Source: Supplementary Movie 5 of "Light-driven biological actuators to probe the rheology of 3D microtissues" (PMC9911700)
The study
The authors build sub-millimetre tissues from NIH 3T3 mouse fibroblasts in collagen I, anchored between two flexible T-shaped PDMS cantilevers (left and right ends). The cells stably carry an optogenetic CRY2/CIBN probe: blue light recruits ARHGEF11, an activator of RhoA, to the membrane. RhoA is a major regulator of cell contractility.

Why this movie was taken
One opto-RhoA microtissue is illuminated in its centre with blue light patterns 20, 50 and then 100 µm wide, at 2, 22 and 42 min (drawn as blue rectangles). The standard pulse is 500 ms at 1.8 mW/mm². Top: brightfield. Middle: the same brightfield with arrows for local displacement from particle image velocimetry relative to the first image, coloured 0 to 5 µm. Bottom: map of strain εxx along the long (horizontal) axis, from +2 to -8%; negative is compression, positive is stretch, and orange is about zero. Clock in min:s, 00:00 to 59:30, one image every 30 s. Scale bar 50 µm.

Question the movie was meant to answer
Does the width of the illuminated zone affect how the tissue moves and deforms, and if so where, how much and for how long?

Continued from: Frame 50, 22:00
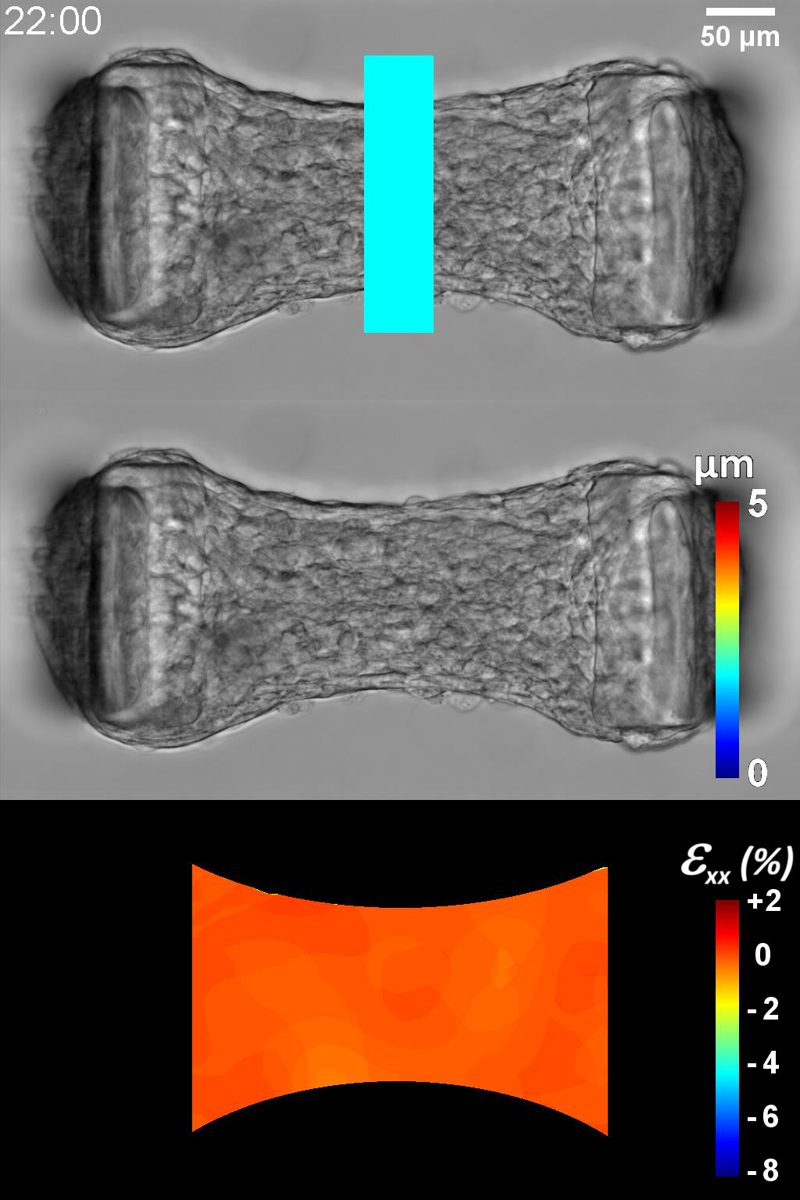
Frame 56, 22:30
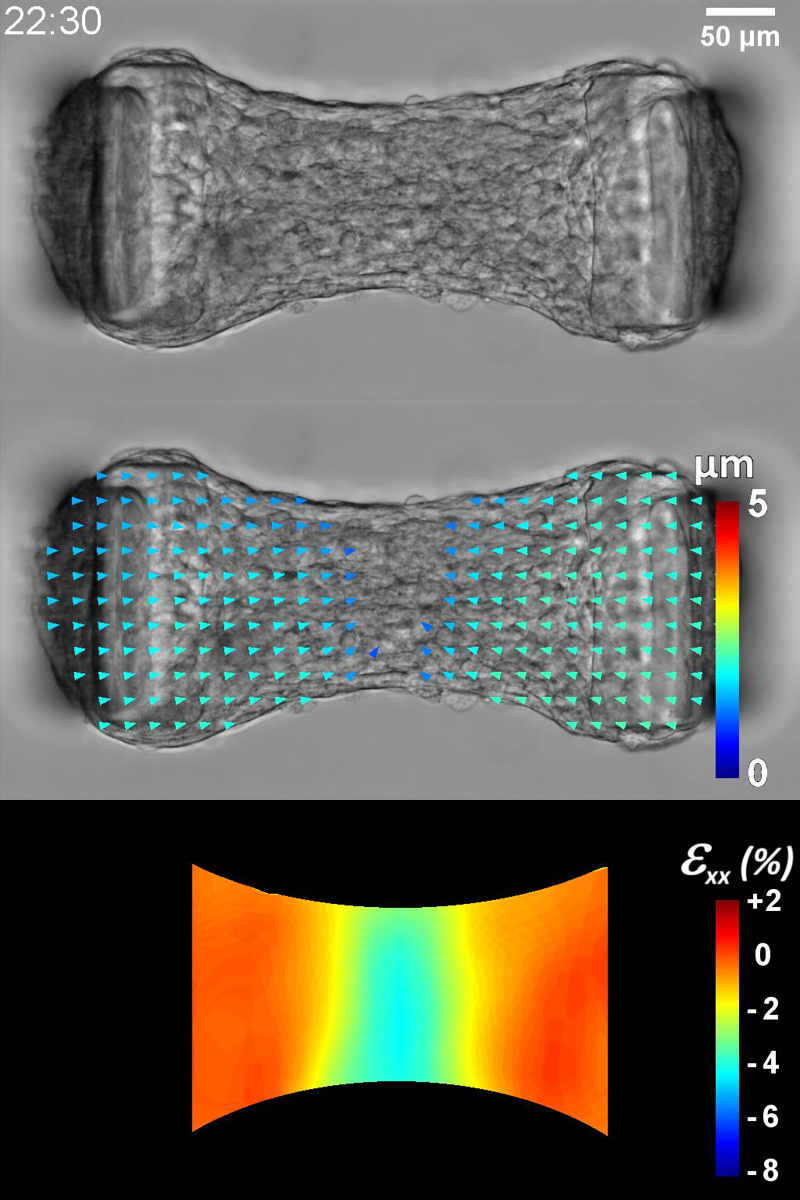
Within 30 s of the 50 µm pulse, the lit fibroblasts contract and pull both anchors inward, as fast as after the first pulse and again consistent with activation of existing myosin through RhoA-ROCK. Peak compression at the waist is about 4%, roughly a quarter above the 20 µm response at this delay. The compressed zone is wider as well, by about a seventh, and flank displacement rises from about 1.3 µm to roughly 2 µm. Deeper and broader compression both contribute, so this comparison alone does not show that the extra shortening comes only from more contracting cells in series. Displacement tracking and scattered light blur the 20 µm zone most, which would lower its apparent peak and widen it.

This supports my prediction of greater anchor movement, but displacement rises by less than half for 2.5 times the lit width. Light spreading beyond the pattern's edge would make the two zones less different than they are drawn, and increasing cantilever resistance could limit shortening.

The unlit flanks again transmit the pull with near-zero strain, apart from faint stretch on the right. The right anchor moves slightly more, possibly because the cantilevers differ in stiffness.

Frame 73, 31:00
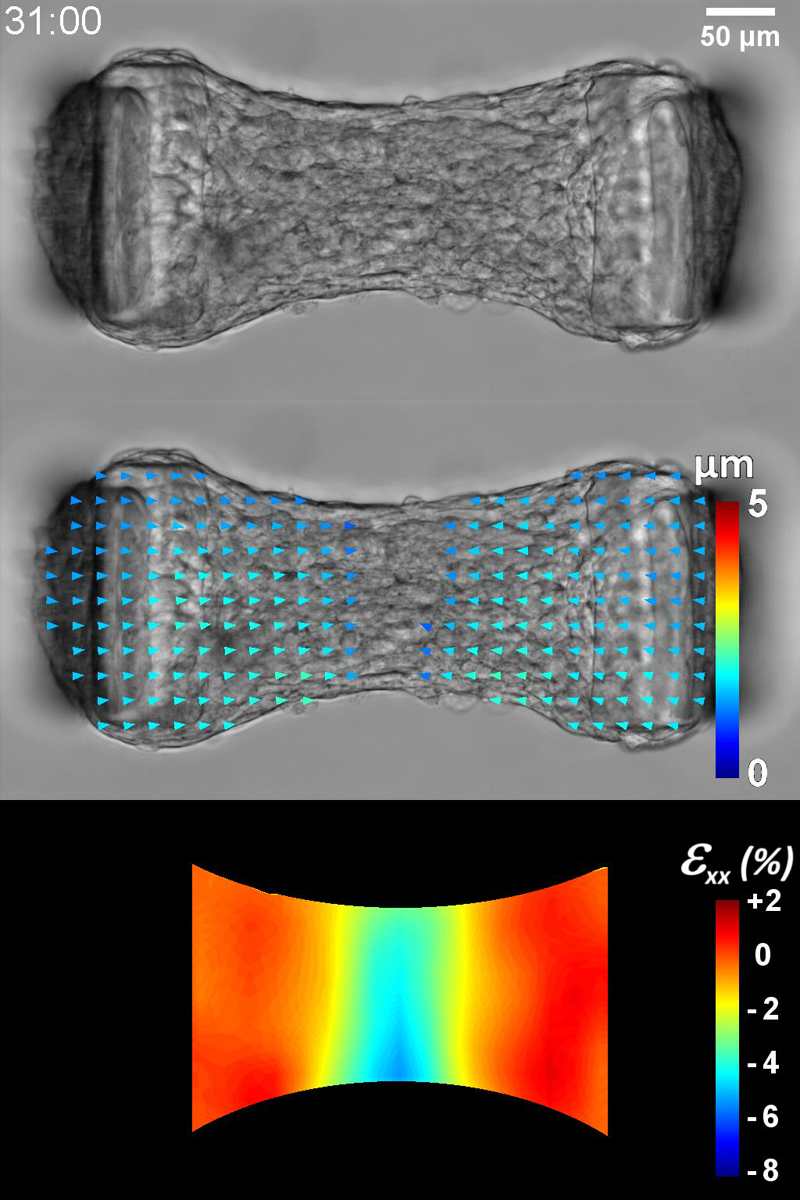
The waist fibroblasts keep shortening until about 25:30, some 3.5 min after the 50 µm pulse, then relax more slowly. Central compression reaches 7-8%, touching the map's limit at the lower free edge, with flank displacement of about 3 µm, against about 6% and slightly above 2 µm for the 20 µm pulse. The anchors' combined approach grows from 3.8 to 5.4 µm. Peak strain rises by at least a quarter and the compressed zone widens by about a sixth, so wider light both deepens and broadens the contraction here; tracking blur of the narrower zone may exaggerate the first.

By 31:00 compression is about 4-5% and flank displacement about 1.5-2 µm. Both pulses leave roughly 60% of peak compression after 9 min, so duration is probably set by CRY2-RhoA-ROCK-myosin kinetics and local viscoelasticity rather than by zone width.

As after the first pulse, the waist is at least as compressed as on its way in, yet the anchors, especially the right, are displaced less, while weak flank stretch persists, having peaked 2-3 min after the waist. That repeat strengthens the case for viscoelastic yielding. Compression stays deepest at the lower free edge, perhaps because cells there are better aligned or more contractile.

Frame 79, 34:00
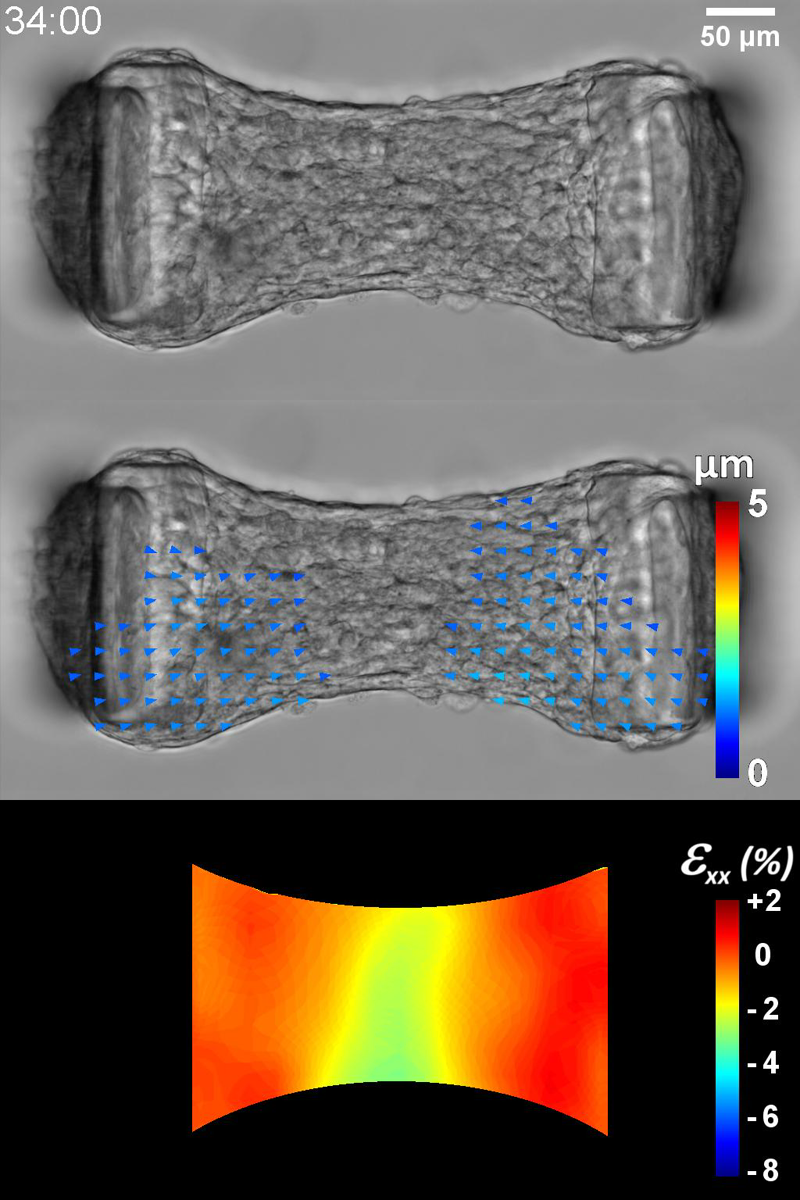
The tissue is re-lengthening as the waist fibroblasts lose their light-induced contraction and the bent cantilevers and stretched flanks pull them back out. Central compression falls from about 4-5% to roughly 2-3%, and remaining flank displacement drops to about 1-1.5 µm. About a third of peak compression remains 12 min after the pulse, against some 40% at this delay after the 20 µm pulse. The wider response therefore does not last longer; proportionally it has recovered slightly more, so decay still seems set by signalling and tissue mechanics rather than lit width.

Recovery is uneven across the band. The upper side falls below the arrow threshold first, especially on the left, while the lower side stays displaced and its edge most compressed. Because that edge also contracted most, it may simply have further to return; slower myosin deactivation there is possible but unproven. The cantilever heads probably rotate slightly as they spring back.

Flank stretch eases on the lower left but persists on the right, suggesting that part is elastic and part a slower rearrangement.

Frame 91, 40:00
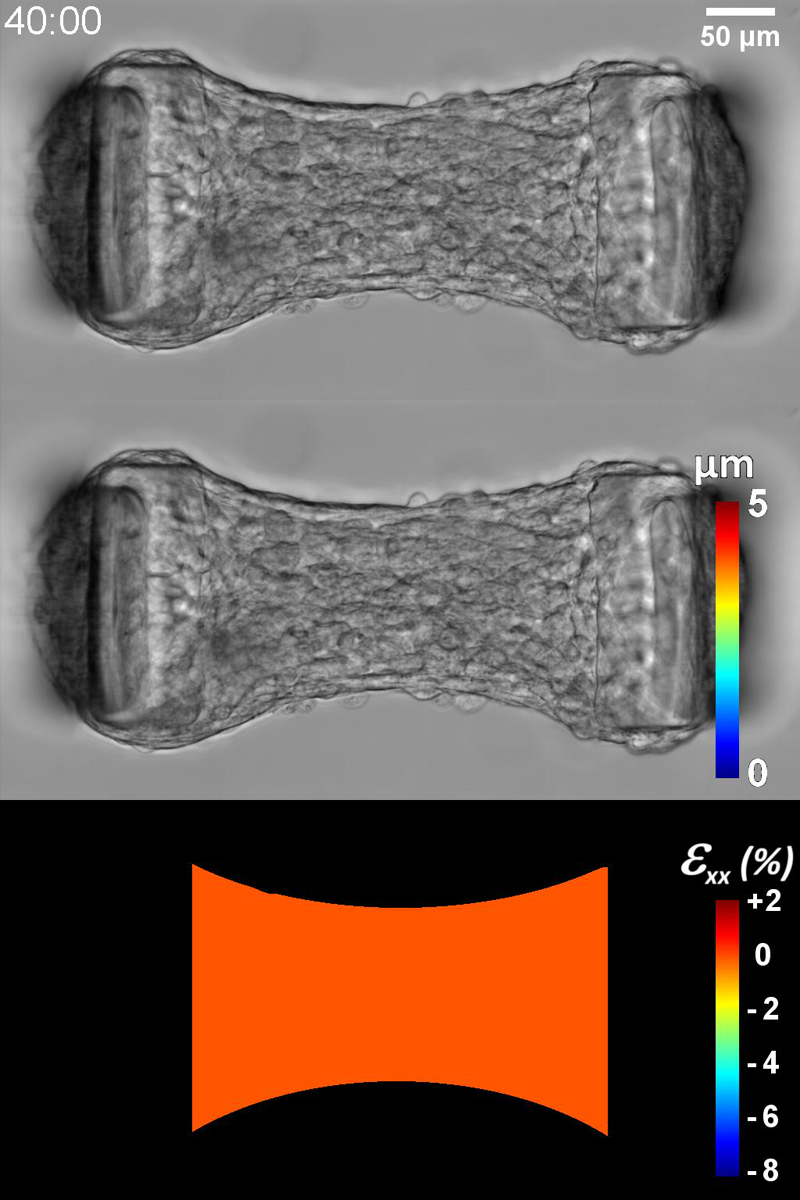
Until 39:30 the waist fibroblasts keep relaxing, fastest before about 37:00. Compression falls from 2-3% to roughly 1-1.5% across most of the waist, staying nearer 2% at the lower free edge. This fits largely faded RhoA-ROCK activity followed by slow viscous return or lingering myosin tone. The residual shortening shifts left of the waist along that edge, about where a weak compressed spot preceded the pulse, so slow local cell activity may contribute.

Each anchor is still about 0.8 µm inward, the same as at this delay after the first pulse although it had moved further, so proportionally more has been recovered. Displacement is largest along the lower half of both flanks, and right-flank stretch barely eases, favouring slow rearrangement there.

At 40:00 the recording breaks again: the cantilevers jump outward by about 1.6 µm on the left and 2.1 µm on the right, ending about 2.3 µm further apart than before the 50 µm pulse and almost 4 µm further than at 00:00. A pause in which the tissue relaxed fully, and past its earlier resting length, explains this best, with refocusing perhaps adding to the changed outlines and extra rounded profiles. Resting tension has probably fallen again. The map's zero strain only marks the new reference.

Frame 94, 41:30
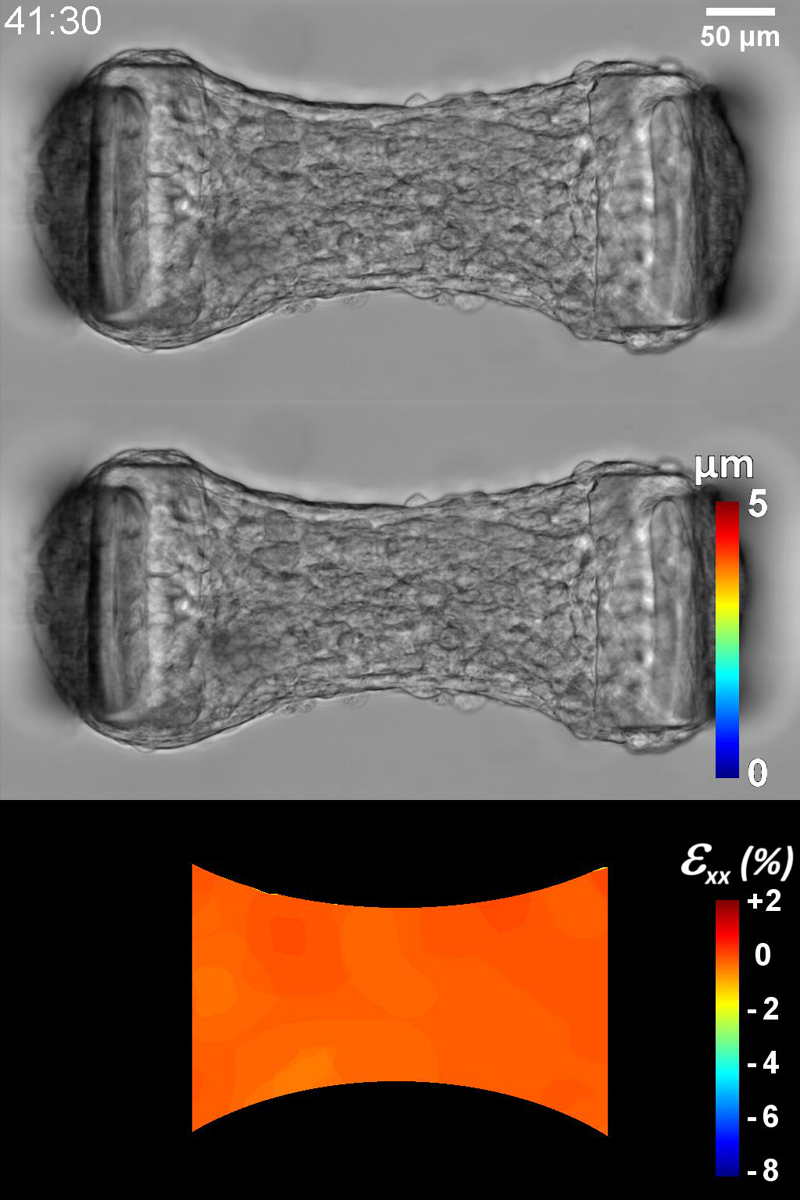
The tissue is close to mechanical balance just before the 100 µm pulse, with no displacement arrows and the waist holding its form, but the fibroblasts' resting pull again slightly exceeds the cantilevers' resistance: over 90 s the anchors creep together by about 0.5 µm, as they did before the first pulse. Recovery from the 50 µm pulse would move them apart, so this is a slow contraction that precedes the light. Renewed tone after the break, or weak probe activation by imaging light, could produce it. Strain stays mostly within a few tenths of a percent of zero, in faint shifting patches.

One patch is more consistent. At the lower free edge, left of the waist, weak compression appears by 41:00 and strengthens by 41:30, still under about 0.5%. A similar spot arose nearby before the 50 µm pulse, and residual shortening later settled there. It may be slow spontaneous contraction by a local group of edge cells, although a tracking bias near the curved edge could also recur there.

Rounded cells and bulk outlines barely change, again favouring a pause at 40:00.

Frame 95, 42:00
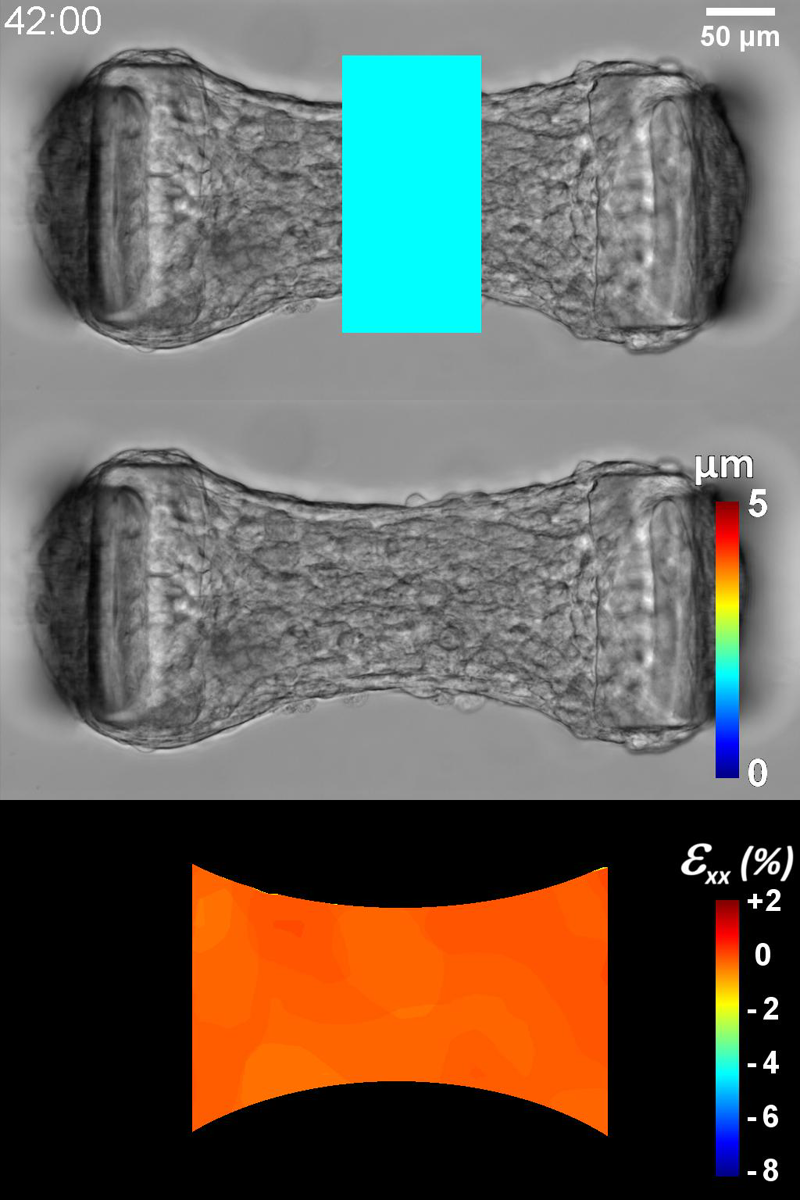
The waist fibroblasts now receive the 100 µm pulse but have not yet shortened visibly. Cell outlines beside the lit band, the free edges and the anchors show no jump, no displacement arrows appear, and strain stays within a few tenths of a percent of zero. As at 22:00, this fits an image taken at or just after the light, before recruited ARHGEF11 can act through RhoA and ROCK on myosin.

The compressed spot at the lower free edge weakens and spreads instead of deepening, so tracking fluctuation now looks at least as likely there as slow spontaneous contraction.

The light now covers about a third of the tissue between the anchors, leaving shorter unlit flanks in series. If width mainly recruits more contracting cells, the compressed zone should broaden and the anchors and flanks move further than the roughly 3 µm seen before, with peak strain rising less. Stiffening resistance from the bent cantilevers could limit that gain.

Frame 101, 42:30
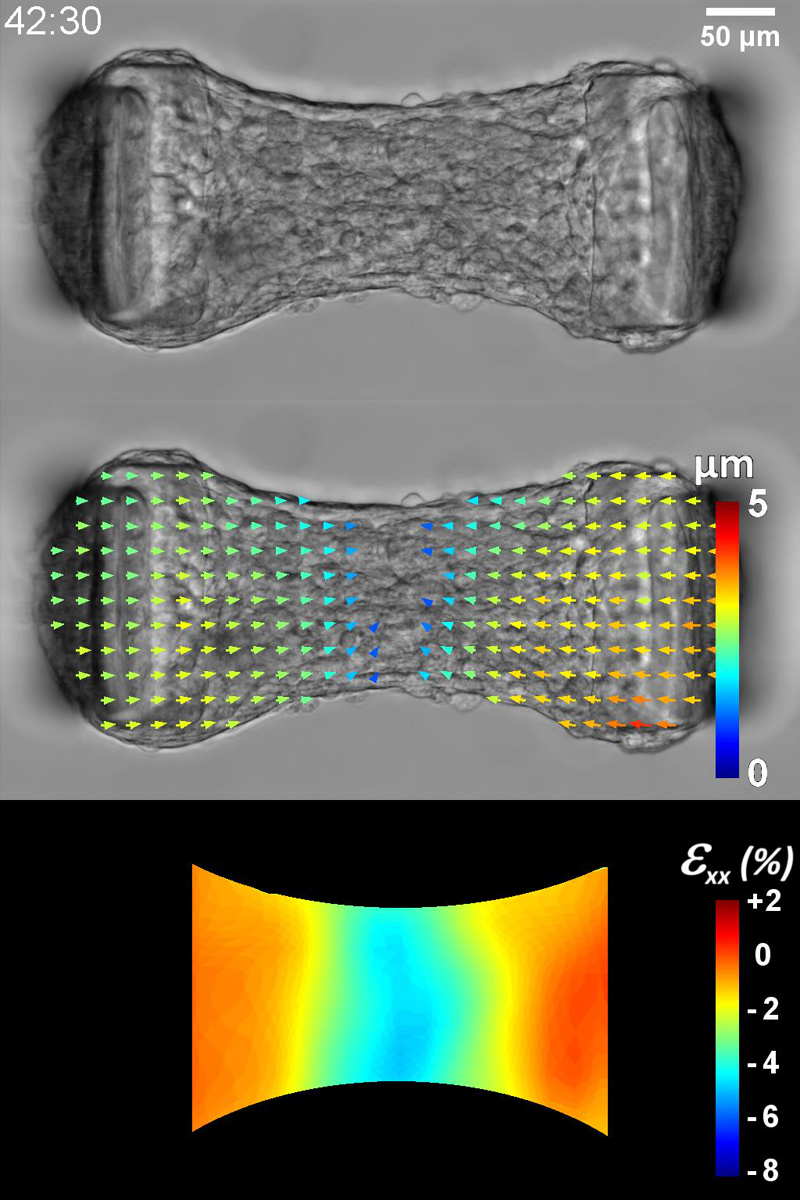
Within 30 s of the 100 µm pulse, the lit fibroblasts contract together and pull both cantilevers inward, at a speed that again fits existing myosin being activated through RhoA-ROCK. Peak compression is about 5%, only modestly above the roughly 4% at this delay after 50 µm, but the strongly compressed zone is much broader. Anchor displacement is already about 2.5-3 µm on the left and 3-3.5 µm on the right, against 1.5-2 µm before. This supports the recruitment of more contracting cells in series, and resistance from the bent anchors has not yet prevented a substantial gain.

Inward displacement falls gradually toward the waist, so shortening is shared across the lit cells. Strain peaks centrally rather than forming a plateau, perhaps because cells at the light's edge work against unlit neighbours, though scattered light and tracking blur also smooth the profile.

The outer right flank stays near zero strain, while the left is slightly compressed, under about 1%. The right anchor moves more again, most at its lower corner, so it probably rotates slightly or is more compliant.

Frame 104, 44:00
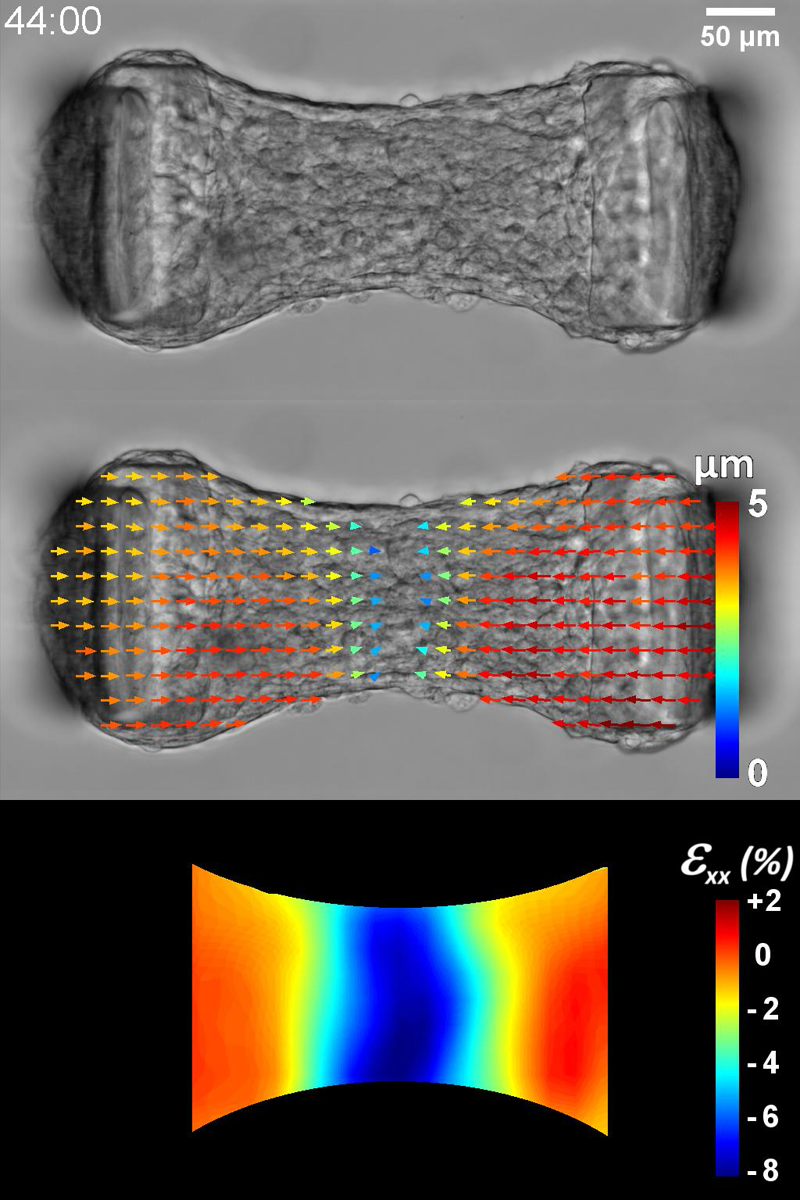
The lit fibroblasts keep shortening, but ever more slowly: peak compression deepens from about 5% to nearly 8%, with the largest step in the first 30 s. This fits myosin activity still building through RhoA-ROCK while bent cantilevers increasingly resist. Peak compression already matches the 50 µm pulse's maximum of 7-8%, although the map ends at 8%. The anchors have moved further, about 3.5-4 µm on the left and 4.5 µm or more on the right, against about 2.5-3 µm at the 50 µm peak, again favouring more contracting cells in series over much stronger shortening of each.

Contraction does not spread outward: it deepens mainly at the centre, while unlit flanks lengthen slightly. Tissue bordering the lit zone on the left now moves more than its anchor, and stretch beside the right anchor approaches 1%. The left flank's earlier weak compression largely disappears, except toward the upper edge, so it was not sustained contraction there. The flanks probably yield elastically or viscoelastically as tension rises; recovery may help separate these.

